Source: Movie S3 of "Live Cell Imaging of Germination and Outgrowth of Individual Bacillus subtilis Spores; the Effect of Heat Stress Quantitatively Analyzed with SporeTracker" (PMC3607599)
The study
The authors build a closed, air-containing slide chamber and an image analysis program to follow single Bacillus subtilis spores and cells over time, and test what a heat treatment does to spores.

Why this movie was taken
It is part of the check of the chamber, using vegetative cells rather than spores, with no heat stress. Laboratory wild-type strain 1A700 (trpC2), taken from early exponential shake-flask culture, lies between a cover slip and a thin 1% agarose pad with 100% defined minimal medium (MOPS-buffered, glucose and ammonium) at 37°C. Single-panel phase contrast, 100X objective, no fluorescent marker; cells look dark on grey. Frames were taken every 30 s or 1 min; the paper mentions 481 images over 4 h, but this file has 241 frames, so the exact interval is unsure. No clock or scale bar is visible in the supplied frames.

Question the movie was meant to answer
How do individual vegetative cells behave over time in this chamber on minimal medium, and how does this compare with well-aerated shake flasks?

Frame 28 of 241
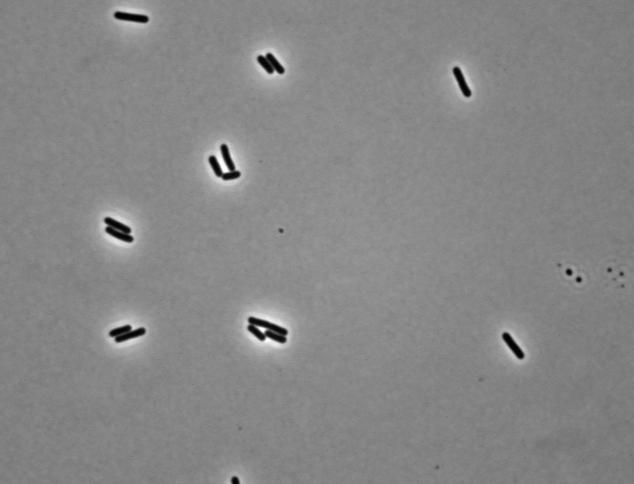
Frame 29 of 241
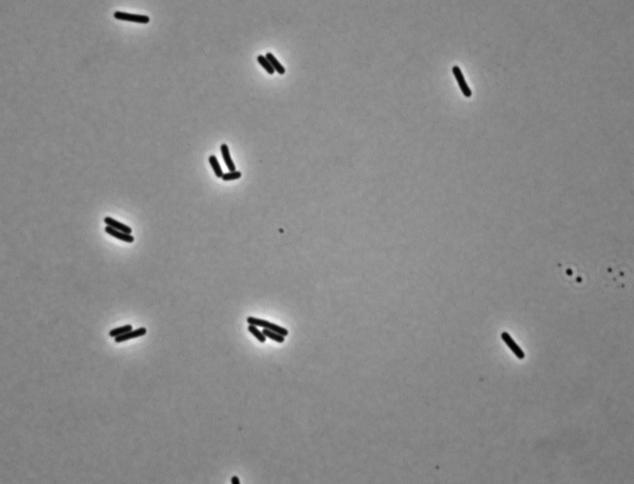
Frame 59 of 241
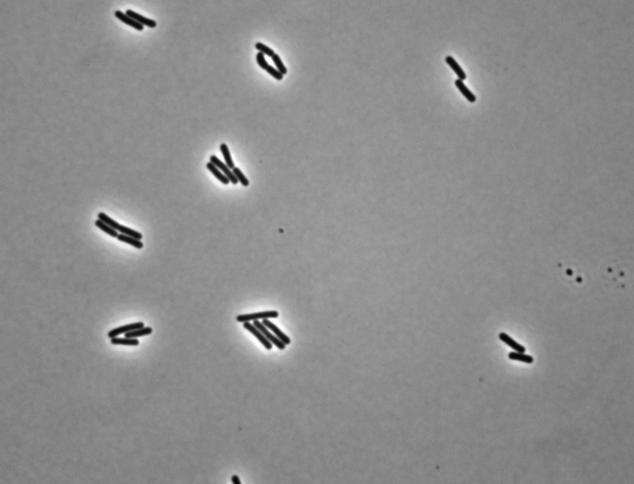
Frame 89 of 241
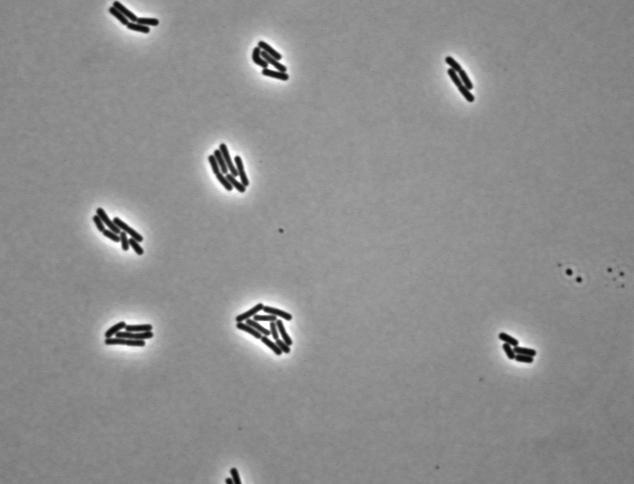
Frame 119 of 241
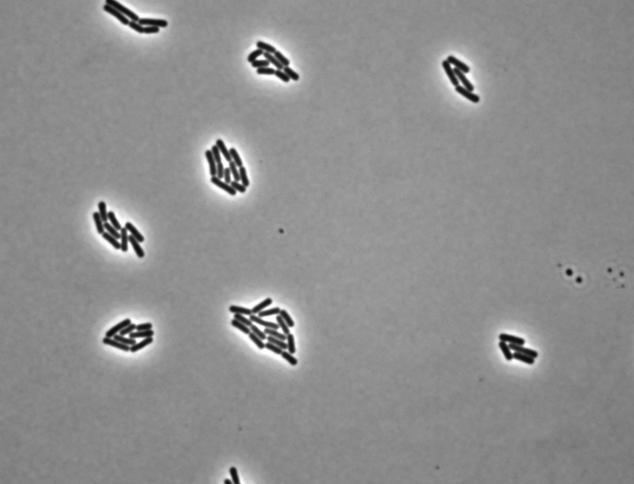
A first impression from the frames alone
Paired sisters open into closed eye-shaped rings with joined ends. Seen: two parallel sisters bow apart at midcell while their end poles stay together, enclosing a lens-shaped gap bounded by three or four cells. This recurs in separate lineages. A purely repulsive pair would not be expected to keep both ends shut. Inference: poles adhere, or are pinned by agarose, more strongly than sidewalls, and new septa act as hinges as the cells lengthen. Nothing in the background describes this motif.

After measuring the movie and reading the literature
Growing sister bacteria sometimes bow into eye-shaped rings
In three of eight small groups of Bacillus cells growing under a gel, two side-by-side cells bowed apart in the middle while their ends stayed in contact for about 12 to 20 minutes, which may simply be growing cells bending against resistance, although the cause was not tested directly.

When a rod-shaped bacterium divides under an agarose pad, its daughters usually slip side by side and lengthen together. The first reader saw some pairs bow apart in the middle with ends together, leaving an eye-shaped hole, and inferred sticky or pinned poles. Adhesion, friction and stiffness cannot be measured from this movie, so any cause is an inference.

The shape is real but limited: 3 of 8 colonies open durably, 1 briefly, 4 not. It appears in the second colony (frames 44-62), lower-left (42-57) and upper-right (89-101). The cells' centrelines stay near contact distance at the ends (about 6-9 px), while the middle widens from about 7-8 to 10.5-11.8 px. The hole lasts about 12-20 min at one frame per minute (from Fig 3C), then collapses when a daughter swings inward. Only the second is close to a two-sided eye, and its left contact loosens somewhat; lower-left is mainly one cell bowing, and upper-right is a staggered parallelogram with poles against flanks. Mid-left, lower-right and top bend together in one direction instead. By eye, 2 of 4 other movies show similar gaps: TSB and LB, not the two spore movies.

Bending against resistance is the simplest account. In 4 of 6 founders, the cell or chain bent at least 8 degrees with no partner. A neighbour blocks inward bending, leaving outward or shared bending, and both occur. The reader argued that repulsive cells should not keep both ends shut; in a simple model, flexible repulsive rods did so in 4 of 8 runs. Evidence against my account: the founder of the best ring stayed nearly straight (at most 2.8 degrees until separation), stiff model rods never opened (0/8 in three settings), and model settings were arbitrary. Firm pole anchoring is unlikely, since the second pair's overlap grew from 22 to 32 px while bowing could absorb only about 1 px (geometry), though single poles were not tracked. Weak pole preference, pad-driven attraction and inherited curvature remain open. Bows turn into kinks at new septa, as the reader's hinge idea predicts.

The source paper prints two of the rings in Fig 3C, without comment in the passages read. The nearest paper opened, PMC5856753, describes polar adhesion, growth-driven buckling and gaps in E. coli and P. aeruginosa. What is left is a small B. subtilis example. Labelled old poles and many more pairs, scored for outward against shared bending, would test whether poles bias the outcome.

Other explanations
1. Poles held to gel or glass more strongly than flanks (part of the reader's inference): about 40% as a contributor. For: polar adhesion in E. coli and P. aeruginosa (PMC5856753); flexible model rods open wider with tenfold pole drag (up to 15.4 px, 5/8 runs). Against firm pinning: the second pair's overlap grows 22 to 32 px (frames 41-62) while bows of 2-4 px absorb only about 0.4-1.4 px (geometry). Overlap is not a direct measure of pole movement over the gel; poles were not tracked singly.
2. Pole-to-pole glue: about 15%. For: ends remain in or near contact while the middle opens. Against: repulsion alone can give this in the model; contacts break within 12-20 min; upper-right corners are pole-on-flank; an S1 lens closed with poles that began apart (by eye). Not tested directly.
3. Attraction by pad or liquid film: about 20% as a contributor. For: separated ends converge in S1. Against: growth bending could do the same. Untested.
4. Inherited cell-wall curvature: about 15% as a contributor. Untested.
5. Optical halo: under 5%. The bright gap is partly halo, but dark centrelines separate by 3-5 px, and straight pairs do not show it.

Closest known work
Nearest opened: PMC5856753: E. coli and P. aeruginosa under gel; old-pole adhesion, growth tension, buckling with rapid rearrangement of daughters after septation, and gaps from orientational disorder. Same: confinement, resisted growth, buckling, gaps. What is left as new: only that B. subtilis pairs show closed lens gaps at the two-to-four-cell stage, in 3 of 8 colonies here; I did not see that motif in the passages read (its figures and movies were not viewed).
PMC2818839 (opened) and PMC3498271 (opened): E. coli daughters slide side by side into four-cell arrays, attributed to substrate interaction; same stage, no lens found in passages read.
PMC6533293 (abstract only): friction and local stress buckle chaining B. subtilis.
PMC4403855 (abstract only): B. subtilis bundle loops, much larger scale.
PMC4208374 (abstract only): mechanics of E. coli microcolonies under agarose.

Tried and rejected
First crops were mis-centred, replaced by a check. A first separation measurement mixed in false minima, replaced by a filtered one, which keeps only distances above 5.5 px and so cannot report closer contact. Enclosed areas after the eight-cell stage are ordinary packing gaps and were not used. The bead model: six settings, 8 runs each, uncalibrated; lenses 0/8, 0/8, 0/8 (stiff), 1/8 (pole drag, soft hinge), 4/8 (flexible, uniform drag), 5/8 (flexible, pole drag). Not done: single-pole tracking, old-pole assignment, quantitative census in S1, S2, S4 and S5.

